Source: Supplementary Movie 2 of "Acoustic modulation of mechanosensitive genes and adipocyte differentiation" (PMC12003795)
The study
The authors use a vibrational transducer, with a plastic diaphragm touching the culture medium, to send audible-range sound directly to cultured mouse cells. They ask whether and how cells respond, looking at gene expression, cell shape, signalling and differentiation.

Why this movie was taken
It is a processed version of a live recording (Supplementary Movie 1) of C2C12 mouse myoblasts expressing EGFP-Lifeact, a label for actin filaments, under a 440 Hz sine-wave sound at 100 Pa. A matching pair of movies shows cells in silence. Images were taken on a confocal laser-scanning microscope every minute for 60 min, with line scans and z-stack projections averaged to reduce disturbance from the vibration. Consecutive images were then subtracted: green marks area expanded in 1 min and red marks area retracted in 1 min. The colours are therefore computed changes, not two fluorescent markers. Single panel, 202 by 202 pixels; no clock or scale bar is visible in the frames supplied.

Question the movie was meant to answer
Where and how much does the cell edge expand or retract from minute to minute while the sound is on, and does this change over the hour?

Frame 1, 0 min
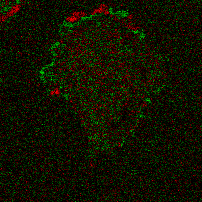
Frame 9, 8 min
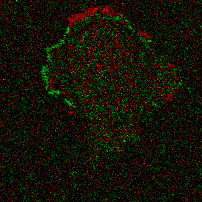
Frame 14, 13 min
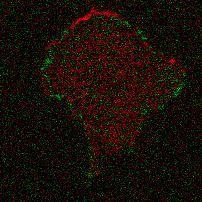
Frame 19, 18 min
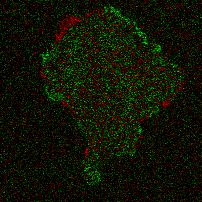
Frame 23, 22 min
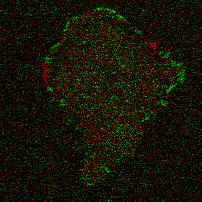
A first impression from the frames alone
The busiest edge gains least, and the quietest edge gains lastingly. The front and outer lobe repeatedly build strong rims and lose them within one to a few minutes. The margin beside the tail base advances by thin, faint steps from about 34 to 46 min with little loss between them. Minute-to-minute area change is therefore a poor proxy for spreading. Retention, probably set by adhesion maturation, may be regulated separately from actin assembly. If sound acts through adhesions, its effect should appear in retention rather than in the total of gain plus loss.

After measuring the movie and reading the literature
Notches in the cell edge keep gains
In the one sound-treated muscle cell shown, the front edge moved back and forth with almost no net gain, while a notch beside the tail filled in and kept most of what it gained, as inward-curved edge did elsewhere on this cell.

First, what cannot be said. The movies carry no adhesion label and show one sounded and one silent cell, so neither adhesion maturation nor an effect of sound on retention can be tested here.

What is seen, in one of one sounded cells: a spreading cell can move its edge a great deal for little growth. It grew 41% while its steps summed to 25,627 px gained and 20,823 lost. The front and left lobe had large turnover and almost no net advance; the margin beside the tail base had smaller turnover and the largest net advance. New ground there survived five minutes 80% of the time, against 44-46% at the front and left lobe (difference 0.37, interval 0.30-0.45). An edge found by gradient, not brightness, agrees: net over path 0.50 against 0.03.

Several measurements cut the claim down. The right lobe was busy and still won lasting ground early. Other lower sectors were as quiet or as retentive as the tail base, and the ratio there shrinks with a higher threshold. From 33 to 46 min the tail base gained as much as the front and lost under half as much, so the difference is in loss. Noise makes up much of the quiet edge's turnover. The silent cell shows no link between activity and survival.

The plainest explanation is shape. Nearly everything gained beside the tail lay within the cell's own convex hull. New pixels deep in a notch survived at 0.83 at the tail base and 0.81 elsewhere on the cell, against 0.52 for the others. So the tail base is not special; inward-curved edge keeps its gains. The silent cell leans the same way, weakly (0.58 against 0.46). Gains at the lower right lay mostly outside the initial hull, so notch filling is not all of it.

The paper shows the uneven outlines in Fig. 3a without comment and reads Fig. 3b as sound activating both expansion and retraction. In this cell traced-edge gain fell in six of six segmentations, to 0.61-0.77 of its start, while subtracting thresholded pixels rose 1.3- to 1.5-fold, as in Fig. 3b. Traced loss is undecided, and edge-band red rose to 1.19. Interior flicker growing with area may explain the plotted rise; how the authors quantified it is not known. Fig. 3c is untouched.

Separable protrusion and retention is known, nearest in PMC3507925, also PMC2684528. What is new is small: survival by place and notch in one cell. Paxillin, Y15 and traced edges in many cells would decide the cause.

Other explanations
1) Retention set by adhesion maturation, perhaps FAK (reader; 20%, can coexist with notch filling). For: Y15 abolishes spreading (Fig. 3e); Nudel loss gives unretained protrusion (PMC2684528). Against: matched notch depth removes the tail-base difference. No adhesion label; untested.
2) The front has reached a steady limit and only ruffles (7%). For: front radius 72.5 -> 74.5 px. Not separable.
3) Segmentation or noise artefact (3%). Against: three thresholds, temporal filter and gradient edge keep the contrast. For: its size depends on threshold (0.24-0.36 vs 0.15) and the noise floor is large.
4) Cell drift: front net near 0 while rear gains, so unlikely.
5) Sound-specific retention: cannot tell, one cell per condition.

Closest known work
Nearest: PMC3507925 (opened): subtracts consecutive masks in spreading cells with and without Rap1 activation; at maximal area gain and loss continue in balance, and less retraction is read as stabilised contacts. Same: gain and loss separated, retention reading. New here: only sector and notch survival within one sounded myoblast.
PMC2684528 (opened): Nudel-depleted cells protrude vigorously but retract within minutes and do not spread, from poor nascent adhesion. Same: activity without gain. Differs: depletion, no sectors.
PMC2535565 (opened): net extension proceeds by protrusion, adhesion and lamellum advance. Differs: actin flow.
PMC7463699 (opened): edge velocity and curvature maps with FAK depletion; its rear is non-protruding.
PMC3914813 (opened): model of transient and stabilised lamellipodia; no sector data.
PMC12527913 (abstract only): curvature decides closure mode of epithelial gaps; multicellular.

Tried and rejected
Busy-gains-least as a general rule: fails at the right lobe and in the silent cell. Tail base as a specially retentive place: not needed once notch depth is matched. Tail base as slow-gaining in 33-46 min: wrong. Artefact and drift: unlikely. My first draft said other notches in the silent cell lack retention; that was unmeasured, and a check shows a weak notch effect there. It also said traced loss stays flat; that holds for some segmentations only. First Movie 2 registration failed (shift limited) and was redone.

